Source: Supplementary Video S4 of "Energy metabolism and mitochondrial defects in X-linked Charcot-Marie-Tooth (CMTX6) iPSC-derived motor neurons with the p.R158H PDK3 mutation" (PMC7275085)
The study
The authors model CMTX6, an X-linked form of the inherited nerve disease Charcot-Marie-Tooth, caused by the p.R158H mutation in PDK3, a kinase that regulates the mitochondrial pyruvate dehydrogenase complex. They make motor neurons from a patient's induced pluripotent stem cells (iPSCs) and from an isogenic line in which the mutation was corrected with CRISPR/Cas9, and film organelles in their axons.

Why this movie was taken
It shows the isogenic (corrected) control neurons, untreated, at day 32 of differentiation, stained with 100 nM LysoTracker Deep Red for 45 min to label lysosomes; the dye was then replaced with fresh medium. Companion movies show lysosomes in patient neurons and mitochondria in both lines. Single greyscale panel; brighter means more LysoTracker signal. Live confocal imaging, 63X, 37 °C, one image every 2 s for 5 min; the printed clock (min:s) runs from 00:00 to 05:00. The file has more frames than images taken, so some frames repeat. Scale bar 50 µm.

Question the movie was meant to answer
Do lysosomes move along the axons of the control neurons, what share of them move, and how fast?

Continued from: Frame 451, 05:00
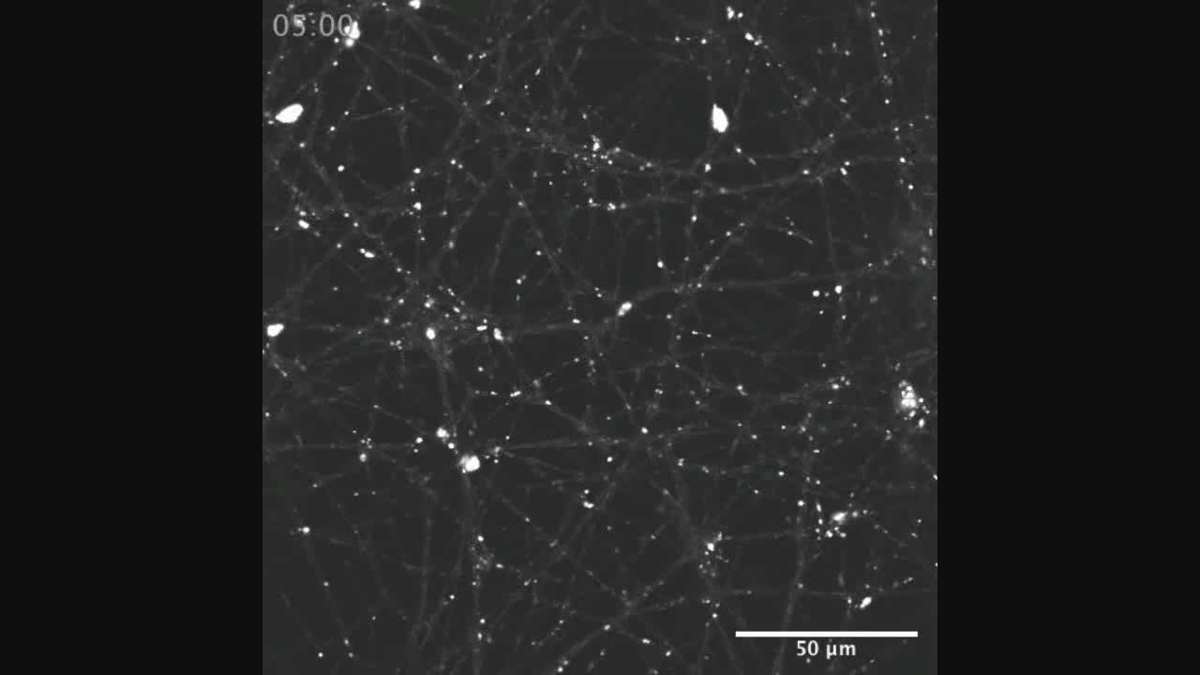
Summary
Axons hold acidic lysosomes, and probably late endosomes, far from the soma. Motors move them along microtubules using ATP. In these corrected neurons, transport continued throughout the five minutes as stop-and-go traffic in several directions. One elongated lysosome ran about 15 µm, reversed at about 00:28, ran back and passed the lower-right cluster by 00:58. Another left its partner soon after 01:10, met and passed a parked punctum at 01:26–01:32, and covered about 45 µm by 02:04. A lysosome in the lower left travelled nearly 40 µm rightward from 02:04 to 02:38. One separated from a neighbour at about 02:34 and covered about 40 µm by 03:14, then parked to the end. Another made repeated leftward legs with pauses from 03:44 to 04:52, about 49 µm in all. Near 04:48 a moving organelle met a parked one; by 05:00 two were visible again.

The large acidic bodies stayed in place from 00:00 to 05:00, so the small puncta's movement is not field drift. The mix of running and parking probably reflects motor engagement and tethering on each organelle.

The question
The movie largely answers this for one field. Lysosomes clearly move, some for 30–45 µm. Among displacements faster than 0.3 µm/s, averages over 6 s had a median near 0.5 µm/s and nine in ten were below about 1 µm/s, pauses included. Single runs commonly reached 1–1.5 µm/s, and one held about 2 µm/s for 14 s (02:38–02:52).

The share depends on the time allowed. Of the bright puncta that could be followed for 20 s, about one in five moved more than 2 µm; about one in eight could not be followed. Over five minutes, only about a third of the starting positions stayed occupied, so most lysosomes probably move eventually, although focus changes add to this. Direction relative to the soma is unknown. In the companion patient recording, a similar share of bright puncta held position over 20 s (about 65% against 72% here), so this pair shows no obvious loss of lysosome motility. One field each cannot settle any effect of PDK3. Reduced transport has been reported for mitochondria in the patient motor neurons (PMC8682796).

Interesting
1. Direction is usually kept but can switch. One lysosome kept its overall direction through several pauses (03:44–04:52), whereas another reversed on one neurite (00:26–00:40). One motor type may dominate on a given organelle while the other stays available. I am confident of both patterns; few organelles reversed. Axons aligned in microfluidic chambers, with dynein or kinesin inhibited, would test it.

2. Parked organelles and clusters do not block traffic. Moving lysosomes passed them at 00:54–00:58, 01:26–01:32 and 03:24–03:34, while others stopped there (01:40, 02:04) or left (00:42, 01:04). Separate microtubules, or separate axons crossing, could explain the passing. I am confident that it occurs, not how. Sparse axon labelling with z-stacks would tell these apart.

3. Some acidic organelles stay fixed for five minutes, and moving ones touch parked partners, yet several contacts came apart again (01:44–01:54, 04:48–05:00). Anchors may hold the fixed ones; the large bodies could instead be cell debris. Brief contact might still allow exchange of contents. LAMP1, LC3 and cathepsin reporters, viability dye and a two-colour content-mixing assay would separate these possibilities.

